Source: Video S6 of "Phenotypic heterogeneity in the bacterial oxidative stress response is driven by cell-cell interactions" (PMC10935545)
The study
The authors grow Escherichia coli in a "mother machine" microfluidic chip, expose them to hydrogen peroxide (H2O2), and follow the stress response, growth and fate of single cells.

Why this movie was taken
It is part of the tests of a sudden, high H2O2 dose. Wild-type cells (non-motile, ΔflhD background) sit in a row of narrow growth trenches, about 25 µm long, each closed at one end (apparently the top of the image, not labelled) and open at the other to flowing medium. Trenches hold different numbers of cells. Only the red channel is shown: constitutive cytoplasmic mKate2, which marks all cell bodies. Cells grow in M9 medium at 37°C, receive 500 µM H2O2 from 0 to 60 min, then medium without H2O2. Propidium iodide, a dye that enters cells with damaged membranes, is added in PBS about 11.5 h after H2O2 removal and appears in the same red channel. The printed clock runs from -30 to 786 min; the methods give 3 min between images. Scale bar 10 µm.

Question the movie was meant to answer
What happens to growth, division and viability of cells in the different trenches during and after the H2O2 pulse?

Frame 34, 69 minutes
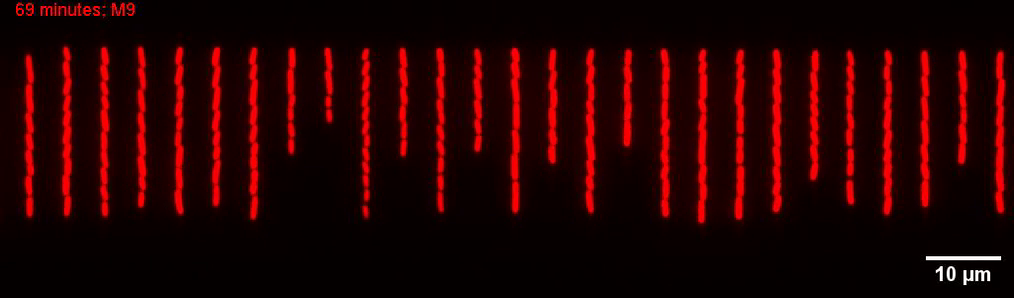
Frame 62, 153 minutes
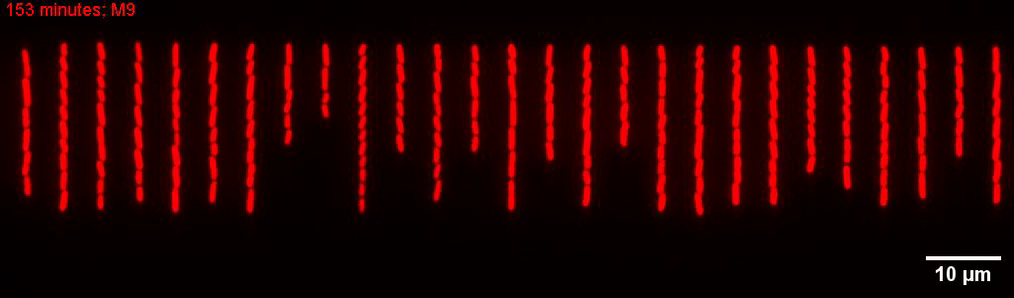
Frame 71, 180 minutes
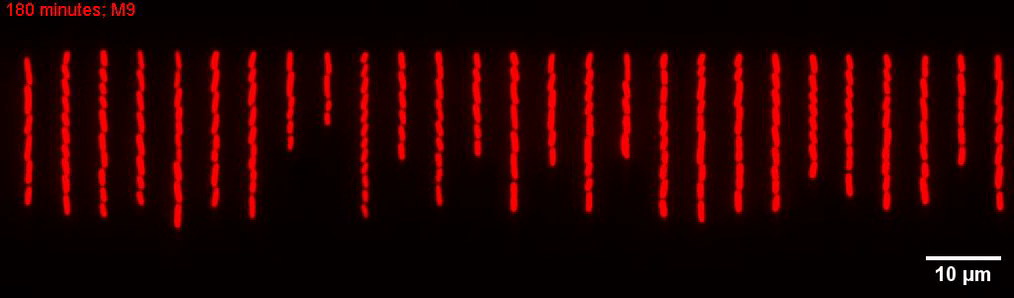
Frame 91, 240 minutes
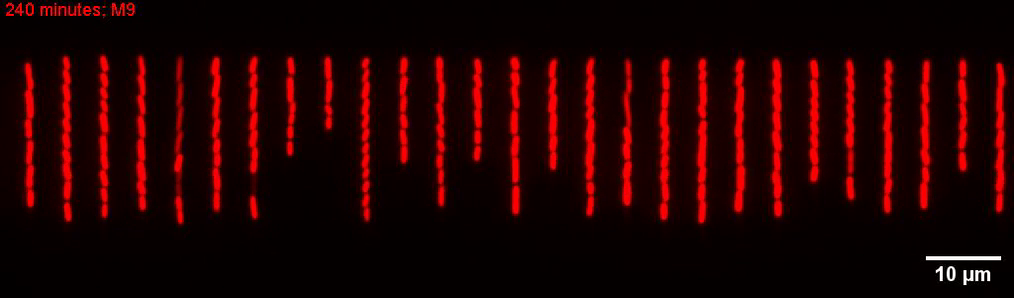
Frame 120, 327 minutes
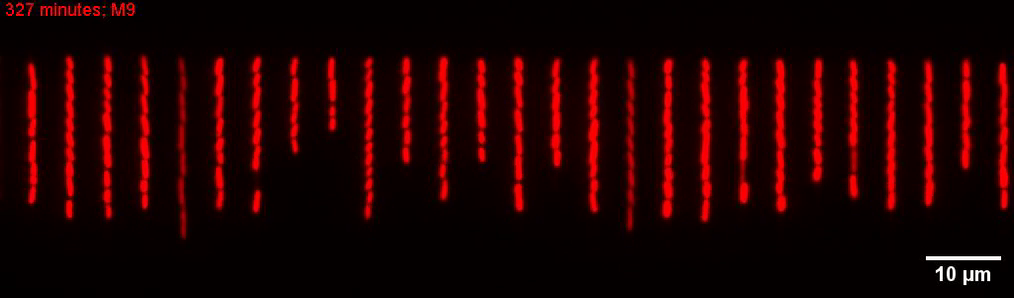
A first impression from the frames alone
Both recoveries start from the single cell at the closed end and leave arrest almost together. Frames: in two separate trenches only the innermost cell resumes elongation, first detectable at about 120-140 min, while all its siblings stay arrested. No further lineage resumes in the following 10 hours. If survivors were placed at random in files of roughly five or more cells, two deepest-cell survivors would be unlikely. Inference: the deepest cell may receive the lowest H2O2 dose behind consuming siblings, or the old-pole mother may differ physiologically. The narrow timing suggests a fairly fixed repair programme followed by an all-or-none outcome, rather than a broad spread of lag times.

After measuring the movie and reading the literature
Sheltered innermost bacteria restart after peroxide shock
After an hour of strong peroxide, sustained growth restarted in only 2 of 27 rows of bacteria, both times from the deepest cell about an hour after removal, which fits the sheltering by neighbours that the authors already report.

The cause of innermost survival cannot be tested in this movie: it has no peroxide sensor, and depth and pole age go together. One statement of the finding also fails, because a cell elsewhere does elongate late. What remains is solid but small.

After an hour of 500 uM H2O2 nearly every E. coli cell in these dead-end trenches stops growing. Sustained growth returns in 2 of 27 files. In both, boundaries outside the first cell move out together, so the innermost cell elongates and its siblings are pushed. Displacement passes 2 px at 123-132 min in file 5 and 135-141 min in file 17, about 63-80 min after removal. Septa follow near 170 and 185 min. A dim segment in file 5 that looked like a second survivor does not lengthen, so it is probably leaking.

Of the other 25 files, 23 lengthen by at most 4 px. File 3 is cells sliding apart and back. File 2 lengthens by 9 px between about 450 and 590 min; its fourth cell goes from about 17 to 22-23 px and then stops without dividing. That region takes up little propidium iodide. In-plane straightening does not explain it, but swelling or overlap in depth might. It is one event. A coarser gap test gave outward readings in files 24 and 27, without file lengthening, and it also failed on the true growers, so I do not rely on it.

The likeliest reason for the deep restarts is shelter by peroxide-consuming siblings. Random placement gives 0.022, a post hoc figure from two events. The stronger evidence is the paper's: regrowth of mothers climbs from near zero with 2-3 barrier cells to about 25% with 9. All those cells are mothers, so pole age alone does not explain it. That curve predicts about four revivals here, and two occurred. File 17, with four barriers, goes against the trend.

A fixed repair timetable is not supported. Regrowth times in Fig. 5C span hundreds of minutes, and two onsets 10-15 min apart within its range need no special cause.

The source, PMC10935545, already reports 13% recovery of mothers, more barriers among them and variable delays, and Fig. S5B arrows these same two trenches. Fig. 6G shows mothers after 500 uM but not survivor position. No other opened movie repeats the treatment. What the paper leaves unscored is non-mother fate, including dye-weak arrested cells. The finding is real, small and largely explained in its source.

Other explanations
1. Old-pole physiology of the mother. For: depth and pole age are fully confounded in 2 of 2 events. Against: among mothers, all old-pole, regrowth still varies with barrier number. Main cause about 12%; a contribution is not excluded.
2. Chance. For: n = 2. Against: 0.022 and the paper's repeats. About 5%.
3. Outer survivors lost to flow. For: outermost cells do leave, in file 5 from about 192 min, and some left other files early. Against: arrested files stay in view over 10 h. About 5%, higher for the very outermost cells.
4. Artefact of drift, saturation or dimming. Against: static files do not move outward after alignment. Saturation hides intensity, not gap positions. About 1%.
5. Timing as two draws from a broad distribution whose bulk lies at about 140-210 min: about 90%.
6. For file 2: straightening of tilted cells, or swelling. In-plane tilt does not decrease (centroid range about 1.1 px before, 1.4 px after) and the cell narrows by about 7% against about 6% in its neighbour. Overlap in depth is untested.

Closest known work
Nearest: PMC10935545 (opened, source): same movie, same 2 trenches, same shelter explanation. It scores mothers only. Left as new: the comparison with siblings inside 2 files, and one unexplained mid-file event; both too small to claim.
PMC9827559 (opened, passages): mother machine, constant H2O2; survival falls steeply above 100 uM and growth recovers after a lag; mothers scored.
PMC6698664 (opened, passages): bulk E. coli; lag rises with dose and recovery fails at high dose; no position.
PMC11272383 (abstract only): collective peroxide detoxification; readout is mutation rate.
PMC8171120 (title and opening only): biofilm and catalase tolerance in Salmonella.

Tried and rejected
Second survivor in file 5: no net lengthening while it dims.
Automatic per-cell tracking: false rises at lysed cells, negative lengths in file 3; used only for file 2 gap positions, checked against profiles.
File lengths of 25-27 in a check were corrupted by the scale bar; re-measured in a check, at most 2 px.
First-gap cross-correlation: unreliable in true growers, outward readings in files 24 and 27 not matched by file length; reported, not relied on.
File 5's first-boundary trace after 171 min jumps to a new septum.
Late tips in files 6 and 27: objects appearing at the mouth, not counted as regrowth.
Straightening in the image plane as the cause in file 2: not supported.

